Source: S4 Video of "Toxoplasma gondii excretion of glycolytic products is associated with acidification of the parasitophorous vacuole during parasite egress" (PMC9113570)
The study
The authors put a pH-sensitive fluorescent protein into the parasitophorous vacuole, the membrane-bound compartment in which the parasites multiply inside a host cell, and film single vacuoles live around the time parasites leave the cell (egress).

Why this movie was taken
To follow vacuole pH in RH-RatpH-RGECO parasites (strain RH, PLP1 present) treated with zaprinast, a chemical inducer of egress. The parasites also carry a red calcium reporter, RGECO, in their cytosol; S3 Video shows that signal for the same vacuole. Left: false-coloured ratio image of ratiometric pHluorin (excitation 410/470 nm), with a colour key from pH 7.0 (black, dark red) to 8.5 (yellow to white). The black outline is not explained; it probably marks the measured vacuole. Right: pH plotted against time, with points every 5 s from 5 to 95 s; an arrow marks zaprinast at about 25 s. Host cells are probably human foreskin fibroblasts (HFF), as in the general methods. No length scale is given.

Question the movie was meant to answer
Does pH in the vacuole change after zaprinast, and if so when, where and in which direction?

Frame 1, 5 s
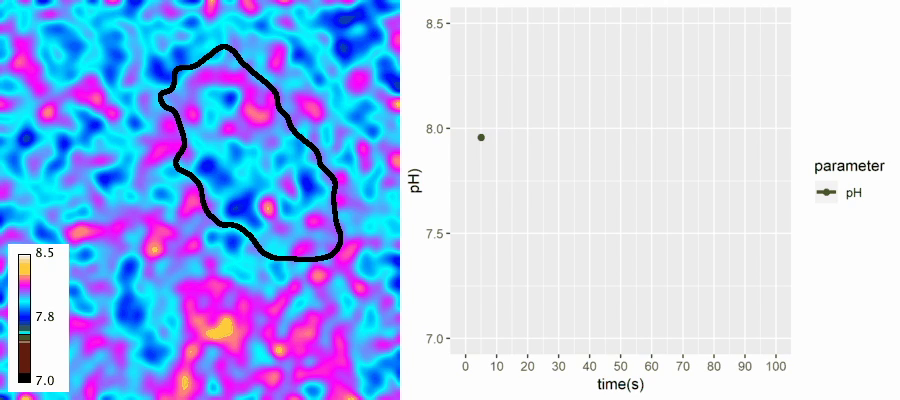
Inside a host cell, probably a fibroblast, *Toxoplasma* tachyzoites multiply within a parasitophorous vacuole. In other work, the vacuole membrane passes small solutes through parasite-made pores, so protons and buffers could probably exchange with host cytosol. The vacuole's pH would then reflect that exchange plus whatever acid or base the parasites export.

Zaprinast blocks parasite phosphodiesterases. From other studies, cGMP then rises and activates protein kinase G, which mobilises calcium. Calcium drives motility and secretion from micronemes, including PLP1, a pore-forming protein that damages the vacuole membrane and works better in acid. This strain has PLP1, so the experiment asks whether the vacuole's pH shifts between the egress signal and escape, when acidification could favour pore formation.

At 5 s, about 20 s before zaprinast, the vacuole is at its unstimulated baseline and mildly alkaline: the ratiometric pHluorin reads about pH 7.95. One point cannot show whether that is steady. Pixels within the presumed vacuole outline range from roughly 7.8 to above 8, but similar mottling continues outside, where little sensor is expected, so these patches are probably ratio noise, not acidic or alkaline microdomains. Individual parasites cannot be resolved, and calcium is not shown here.

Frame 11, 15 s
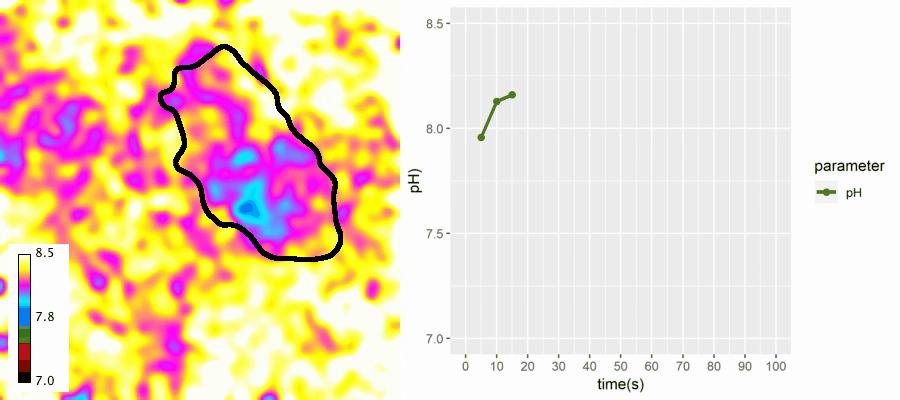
The vacuole has not yet met zaprinast, so the rise in its reading, from about pH 7.95 to 8.13 at 10 s and 8.16 at 15 s, cannot be a response to the egress signal. Real alkalinisation would require net proton loss or base entry across the parasite or vacuole membranes. However, the ratio climbs across the whole field, and about twice as much outside the vacuole as within it, where little sensor is expected. A shift in background or in the balance of the two excitations, rather than proton transport, probably explains much of the rise.

Patches in the lower half of the vacuole stay less alkaline than their surroundings, near 7.9 to 8.0, at both 10 and 15 s. That persistence suggests sensor signal there rather than pure noise, though not necessarily an acidic domain. The 5 s value was therefore not a settled baseline, and any later fall must be judged against this pre-drug drift.

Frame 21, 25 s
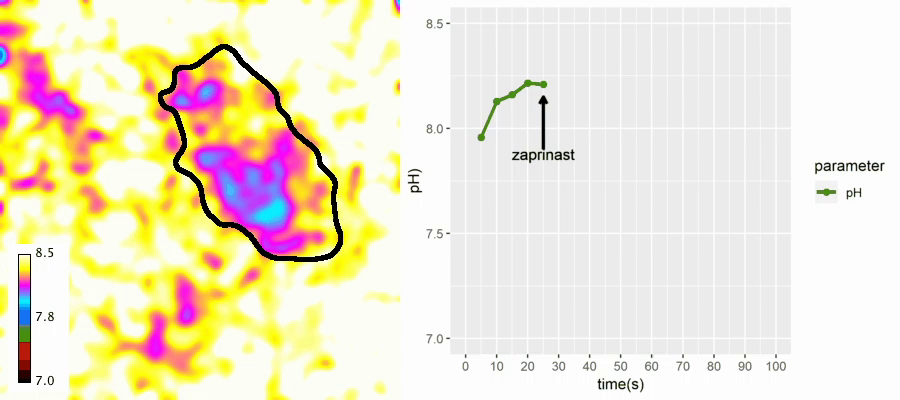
The vacuole's average reading levels off just as zaprinast arrives, at about pH 8.21 at both 20 and 25 s, after the slowing pre-drug rise. The marginal dip is too small to be a response. The drug must still enter the host cell and parasites, block phosphodiesterases and let cGMP build up before calcium release or secretion can follow, so 25 s is best read as the end of the baseline. The companion calcium recording of this vacuole agrees, because RGECO in the parasites is still at its lowest. Two similar points make a better reference than the 5 s value, but a short one.

Outside the outline, about four-fifths of the field now reads at the top of the scale, so any further background drift would be hidden there. Patches in the lower half of the vacuole hold near pH 7.9 to 8.1 and stand out more clearly against it, probably because sensor signal dominates there. The lowest patches shift between samples, so they do not mark a fixed acidic compartment. There is no sign of acidification or parasite exit yet.

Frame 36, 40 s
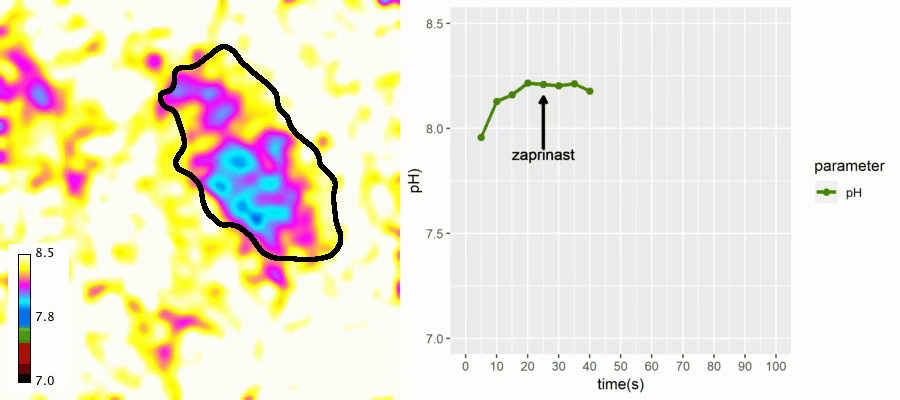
The parasites have now answered zaprinast with a calcium surge, while their vacuole holds its pH. In the companion recording of this vacuole, RGECO starts to rise by 30 s and climbs steeply to 40 s. The vacuole's average stays at about 8.20 to 8.21 for the first 10 s after the drug, then slips to about 8.18 at 40 s. That fall of 0.03 is only slightly larger than the earlier wobble, so it may be the start of acidification but is not yet proof.

The more suggestive change is local. In the middle and lower part of the vacuole, where sensor probably dominates, low-reading patches become more extensive from 30 to 40 s, and the lowest approach pH 7.85. The surroundings stay at the top of the scale, so a falling field does not explain the growing contrast, although clipping could hide a rise. High-reading margins inside the outline would dilute such a change in the average.

Calcium therefore moves before pH, as expected if calcium signalling triggers proton export or acidic secretion, but neither process is visible. The parasites stay packed together, with no sign of egress.

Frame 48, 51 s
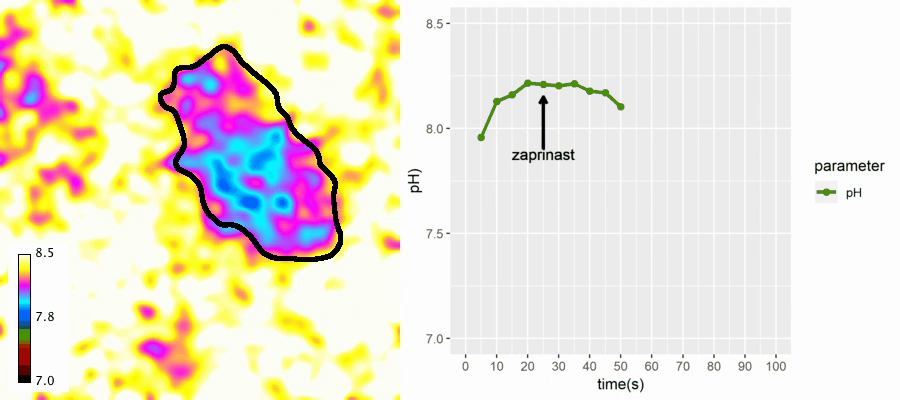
The vacuole is now probably acidifying, about 15 to 25 s after zaprinast. Its average eases to about pH 8.17 at 45 s, then falls faster to about 8.10 at 50 s. That is 0.11 below the plateau, beyond the earlier wobble and equal to roughly 30% more free protons, though still alkaline and above the 5 s reading. In the companion recording, parasite calcium reaches its plateau over these same seconds, so the clear pH fall begins as the calcium rise ends.

The change spreads more than it deepens: by 50 s lower readings reach the upper end and lower margin, nearly filling the outline, while the deepest patches stay near 7.8. The surroundings remain mostly at the top of the scale, so field-wide drift is an unlikely cause. Parasites spreading into the margins are also unlikely, because RGECO shows them still packed in the same outline; spread of sensor between them could contribute.

The parasites are probably exporting protons or acidic secretions after calcium signalling. Early PLP1 damage that admits more acidic host cytosol is an alternative, but the low-reading area still ends largely at the outline, with no visible spill or exit. A ratio alone cannot exclude small leaks.

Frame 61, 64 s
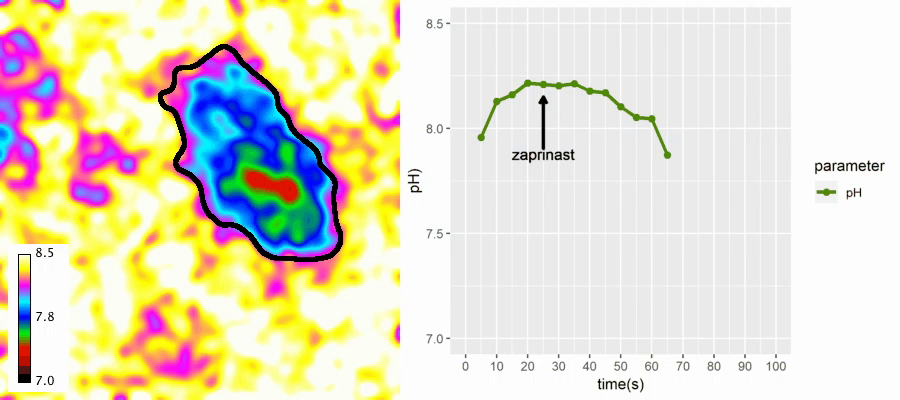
The vacuole is now clearly acidifying, and in steps. Its average falls to about pH 8.05 at 55 s as the centre deepens, pauses at 60 s, then drops to about 7.87 at 65 s, some 40 s after zaprinast. That is 0.34 below the plateau, or about twice the free protons, and it finally passes below the 5 s reading, so pre-drug drift no longer explains it.

Nearly the whole vacuole takes part, and the lower half leads, with a core near pH 7.3, while the surroundings stay mostly high. Because protons should cross a vacuole within about a second, this graded pattern probably reflects weaker sensor signal toward the edges more than a fixed acidic compartment.

Sensor loss alone should pull the ratio up toward the surroundings, so it does not explain the fall. Parasite proton export or acidic secretion remains likely: in other work, induced vacuoles also acidified when the parasites lacked PLP1, and the fall was partly reversed by the ATPase inhibitor DCCD (PMC4223073). Early PLP1 damage letting in host cytosol, typically near pH 7.2 to 7.4 in other cells, also fits here. The parasites still fill one compact mass in the calcium recording, so exit has not begun.

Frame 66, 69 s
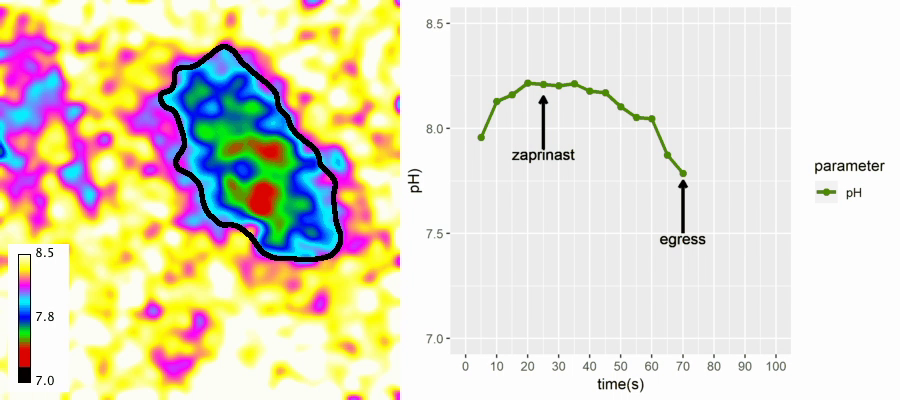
The parasites begin to break out: the authors mark egress here, at 70 s and about 45 s after zaprinast. In the companion calcium recording, parasites in the lower half loosen from one another and press at the lower end, while those in the upper half stay packed. The vacuole's average falls further, from about pH 7.87 to 7.78, a smaller step than the last. It is now 0.43 below the plateau, or about 2.7 times the free protons. Most of this fall came before any parasite movement, so departure cannot have started it.

Acidification now reaches the upper half, which drops to roughly pH 7.7 on average, while the single low core gives way to two, near 7.3. Parasite movement could be redistributing the sensor, since these cores lie in the middle and the loosening lower half.

For the first time, a clear lower-reading fringe extends past the outline on both sides, most strongly on the left. No parasites lie outside on that side, so escaping sensor is more likely than escaping parasites, as PLP1 damage to the vacuole membrane would predict. However, readings also fall slightly in a distant patch of the field, so the fringe alone does not prove rupture. From here, escape and mixing with host cytosol may affect the average as much as proton export.

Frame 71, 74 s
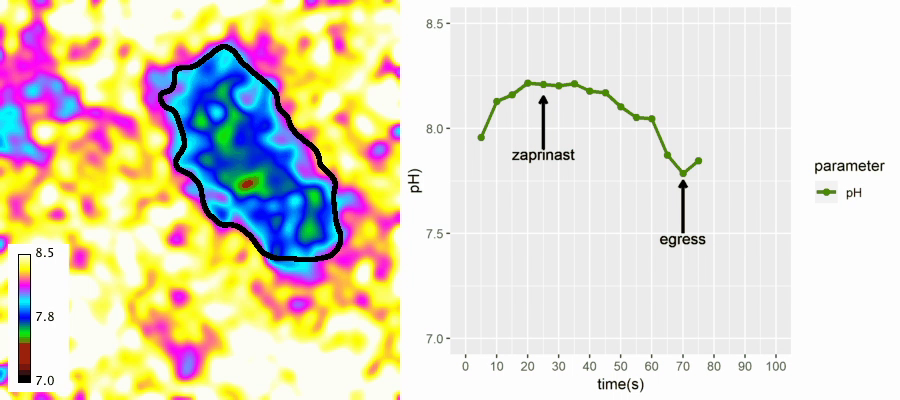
The vacuole's acidification has stopped and its reading begins to reverse as the first parasites leave. In the companion calcium recording, the lower half has broken into separate parasites, one already lies beyond the lower end and another bulges past the right side, while the upper group remains packed. The average rises from about pH 7.78 to 7.85 at 75 s, recovering only about a sixth of the fall. This is one point, but the map agrees: the two low cores collapse to a small remnant in the lower half, most of the middle returns to about 7.7 to 7.8, and the upper right margin climbs in places above 8.

Sensor loss is probably a large part of this, because as signal thins the ratio should drift toward the high surroundings. In a companion recording of another vacuole, the sensor's signal drains within about half a minute while its parasites are still together. A lower-reading fringe now reaches past the lower end, where the parasite has emerged, and along the upper left edge, consistent with escaping sensor. Slower proton export could also contribute.

Simple mixing with host cytosol or medium near pH 7.2 to 7.4 should lower the average, so the rise gives that no support. Falling sensor could mask it, however, and the absolute calibration is uncertain.

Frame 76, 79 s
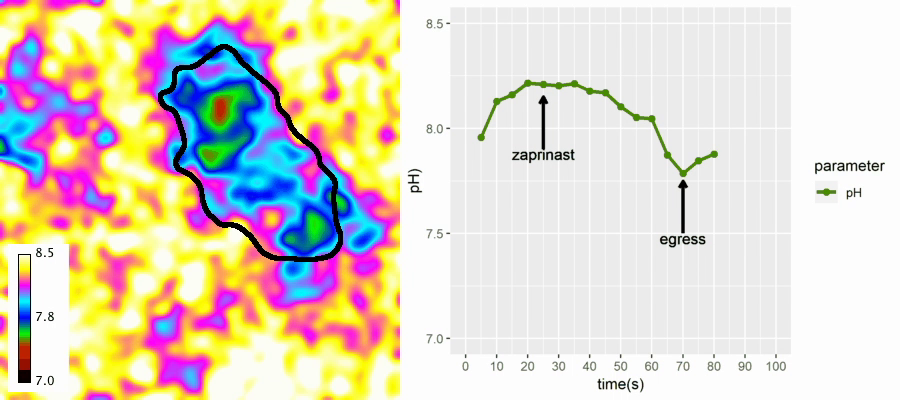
The parasites are dispersing, about 10 s after the marked egress. In the companion calcium recording they separate into a dense group at the upper end and about half a dozen single parasites below it, and several already lie outside the outline. The vacuole's low readings split in a similar way into an upper cluster, with one core near pH 7.4, and a lower one near 7.6. Between them remains a weaker bridge, mostly near 7.8 to 8.0. New compact low patches lie just beyond the lower right margin and lower end, where parasites have emerged, so they are probably parasites leaving with sensor on or inside them. Released sensor around them could add to the signal.

The average edges up only from about pH 7.85 to 7.88 because the fixed outline now mixes low clusters with regions that have probably lost sensor. This supports sensor loss over uniform alkalinisation, since the upper core deepens while the mean rises. The new core lies in and just below the remaining upper parasites and could reflect acid held among them, sensor within acidic secretory compartments, or noise. From here, the average no longer reports the pH of one intact vacuole.

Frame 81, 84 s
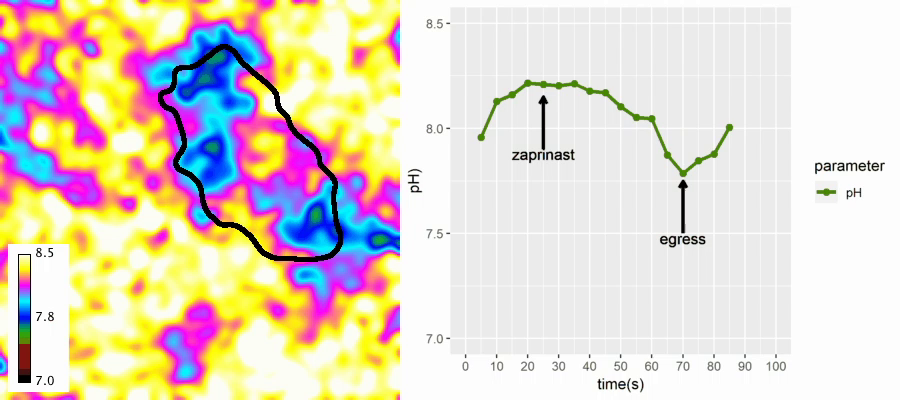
The vacuole is emptying about 15 s after the marked egress, and its average reading jumps from about pH 7.88 to 8.00, the largest rise since the minimum. About half of the fall has now been recovered. The centre and right side climb, in places to 8.2 to 8.4 like the surroundings, leaving separate low groups at the upper end, left side and lower right. In the companion calcium recording, each of these groups coincides with parasites that have not yet left.

Parasites and sensor have largely left the centre, although single parasites still lie there without a clear low reading, which suggests that most sensor was in the fluid around them. A low patch near 7.6 lies farther beyond the lower right margin, joined to the cluster inside by a lower-reading band. RGECO shows parasites moving out on that side, one of them at the edge of the field near the patch, so dispersal is the likely cause.

The upper core near 7.4 has gone and the remaining cores are about 7.6 to 7.7, so it was not a lasting acidic pocket. Dissipating acid could contribute, but thinning sensor would produce the same rise.

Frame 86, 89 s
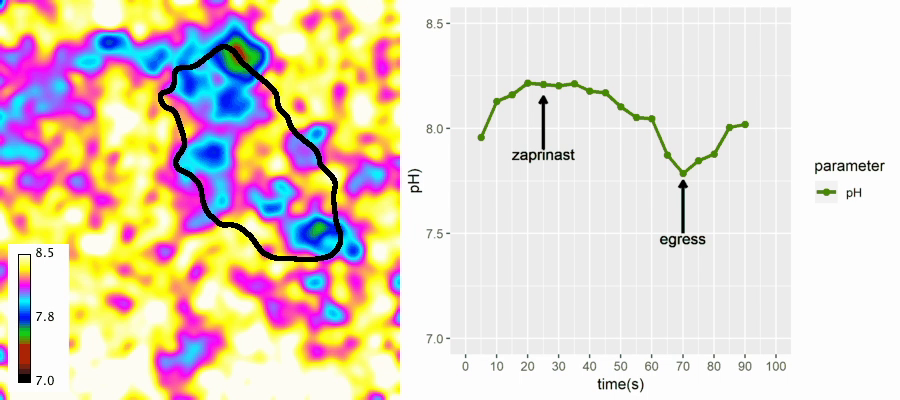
The parasites keep scattering about 20 s after the marked egress, but the average over the old vacuole barely moves, from about pH 8.00 to 8.02, so the rapid rise has not continued. The left and lower right groups shrink and lose depth, and more of the centre reads like the surroundings. In the companion calcium recording about half of the parasite area in view now lies outside the outline.

The upper end does the opposite: a compact core near pH 7.4 now straddles the outline, largely beyond it. It lies on the dense group of parasites pushing out at that end, so it is probably sensor carried by or trapped among them, perhaps in acidic secretory compartments, rather than noise. Low patches also form a broken band from that end toward the far left, where RGECO shows other parasites. Not every parasite reads low, however: one just beyond the left margin and another beyond the right have little or no matching patch, so a low reading is an incomplete marker of parasites.

The low patch beyond the lower right margin has disappeared. The parasite seen near it at the edge of the field has probably left the view. The partial recovery therefore does not show that an intact vacuole is restoring its pH.

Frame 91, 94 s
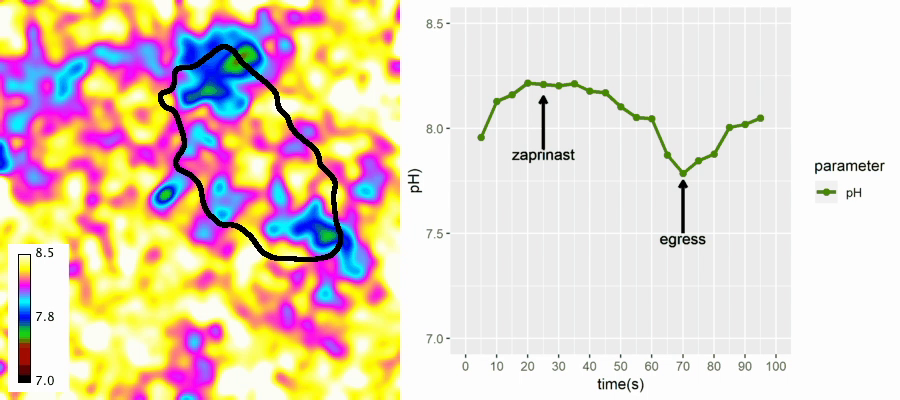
The vacuole has now lost most of its sensor-bearing contents, about 25 s after the marked egress. Its average creeps from about pH 8.02 to 8.05, recovering roughly 60% of the fall, while most of the middle reads like the surroundings. Thinning sensor therefore still explains this rise better than restored vacuole pH.

The left group largely vanishes inside as a compact, elongated patch near 7.6 appears just beyond the adjacent margin. The companion calcium recording shows a parasite there, which was already outside 5 s earlier and has moved only slightly farther, so the patch marks a departed parasite that now reads low. The upper core persists across the boundary, shallower, above a second low core, and the lower right group remains; both coincide with clusters of parasites, so they are lingering parasites with sensor rather than noise or empty residue. Several parasites are still inside the old outline.

Overall, this vacuole acidified after the parasites' calcium surge and mostly before marked egress, across its sensor-rich region. Whether parasite proton export, acidic secretion or early PLP1 leakage drove it remains unresolved here.

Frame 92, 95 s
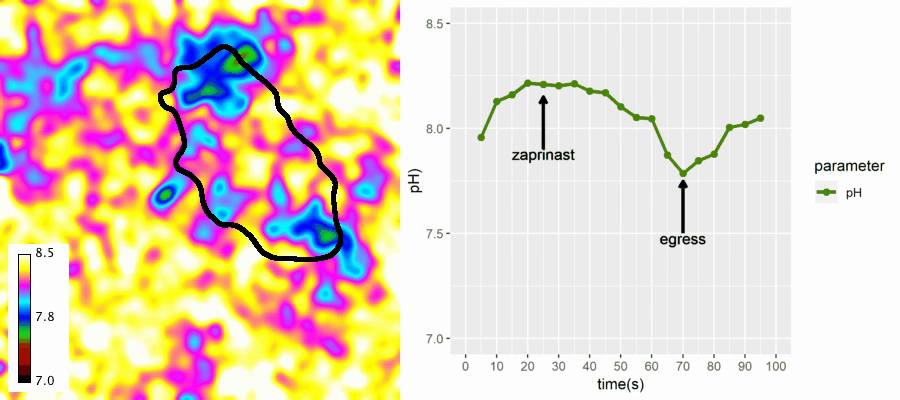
The vacuole shows no further change: both the map and the average, about pH 8.05, are the same as at 94 s. With pH sampled only every 5 s, this is the same measurement shown again, so it does not show that the pH has settled or that the parasite beyond the left margin has stopped moving.

The record therefore ends with the reading still creeping up and about 0.16 below the pre-drug plateau. Low-reading groups remain at the upper end and lower right, where the companion calcium recording shows parasites that have not yet dispersed. Whether the last parasites leave, or the residue simply loses its sensor, lies beyond this movie. A PLP1-deficient vacuole filmed the same way would help separate parasite acid export from PLP1-dependent leakage. In other work, parasites lacking PLP1 still showed a modest vacuole pH fall after a calcium ionophore (PMC4223073), which favours a source that does not need PLP1, though it was not tested with zaprinast or this sensor there.

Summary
*Toxoplasma* parasites multiply inside a parasitophorous vacuole and, in other work, leave after zaprinast raises cGMP and calcium, driving motility and secretion of PLP1, a pore-forming protein. Here the vacuole's reading rose from about pH 7.95 at 5 s to 8.21 at 20 s, before the drug. Because the whole field rose too, and by more, this was probably largely background drift.

After zaprinast at 25 s, parasite calcium moved first: in the companion RGECO recording of this vacuole it rose from 30 s and reached a plateau at 45 to 50 s. Average pH held near 8.2 until 35 s, slipped from 40 s and fell clearly by 50 s. It paused near 8.05 at 55 to 60 s, then dropped to 7.78 at 70 s, the marked egress. Low readings spread through nearly the whole vacuole while most surroundings stayed high. Parasite proton export, acidic secretion or early PLP1 leakage could be the source.

The average then climbed to 8.05 by 95 s as low-reading contents broke up and some appeared outside the outline. RGECO shows that parasites were dispersing: the lower half loosened at 70 s, the first lay outside by 75 s, and the remaining low groups coincide with parasites that left last.

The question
Yes, the vacuole's measured pH falls after zaprinast: by 0.43 units, or about 2.7 times the free protons, with a lag of about 15 to 25 s and mostly before marked egress. The 40, 51, 64 and 69 s frames show this. The change covers nearly the whole vacuole, and is strongest in the middle and lower part. The movie answers when, where and in which direction fairly clearly for this vacuole. The size is less certain because of the pre-drug drift, surroundings clipped at the top of the scale, and weak sensor signal near the margins. There is no vehicle control, but the calcium rise within 5 s of the drug supports zaprinast as the trigger. Another vacuole of the study shows a similar fall, from about pH 8.2 to 7.8 over some 40 s, around natural egress, ending below its steady surroundings. Acidification therefore does not require the drug, and cannot be explained there by sensor loss. The rise after 70 s (74 to 94 s) does not establish re-alkalinisation, because sensor was probably leaving.

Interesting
First, the acidification has two phases, with a pause at 55 to 60 s in the average while low readings still spread a little. Parasite acid export might come first, followed by a burst of secretion or PLP1 leakage. Parasites were still packed at 65 s, so the second phase began before visible departure. Confidence is low from one trace. Faster sampling with a vacuole-leakage marker and PLP1-deficient parasites would test it. In other work, vacuoles of parasites lacking PLP1 still acidified modestly after an ionophore, an effect partly reversed by the ATPase inhibitor DCCD (PMC4223073).

Second, the average stays mildly alkaline even at its minimum, and cores read near 7.3, whereas purified PLP1 lysed red cells more strongly only from pH 6.4 downward (PMC4223073). PLP1 may need only modest acidification here, act in local acid near secreting parasites, or face a lower pH than an average diluted by background reports. I am moderately confident that dilution contributes. Sensor-weighted ratios, in situ calibration and a membrane-tethered sensor would help.

Third, low readings persist after egress at the upper end and lower right, and on a parasite beyond the left margin, although other parasites outside read little lower than their surroundings. Some parasites may carry sensor on their surface or in acidic secretory compartments, or sensor may be trapped among those still clustered. Confidence is moderate that the patches mark parasites, but low about why they read low. Raw channels would show how much sensor each carries, and a proton-pump inhibitor applied after egress could test for acidic compartments.

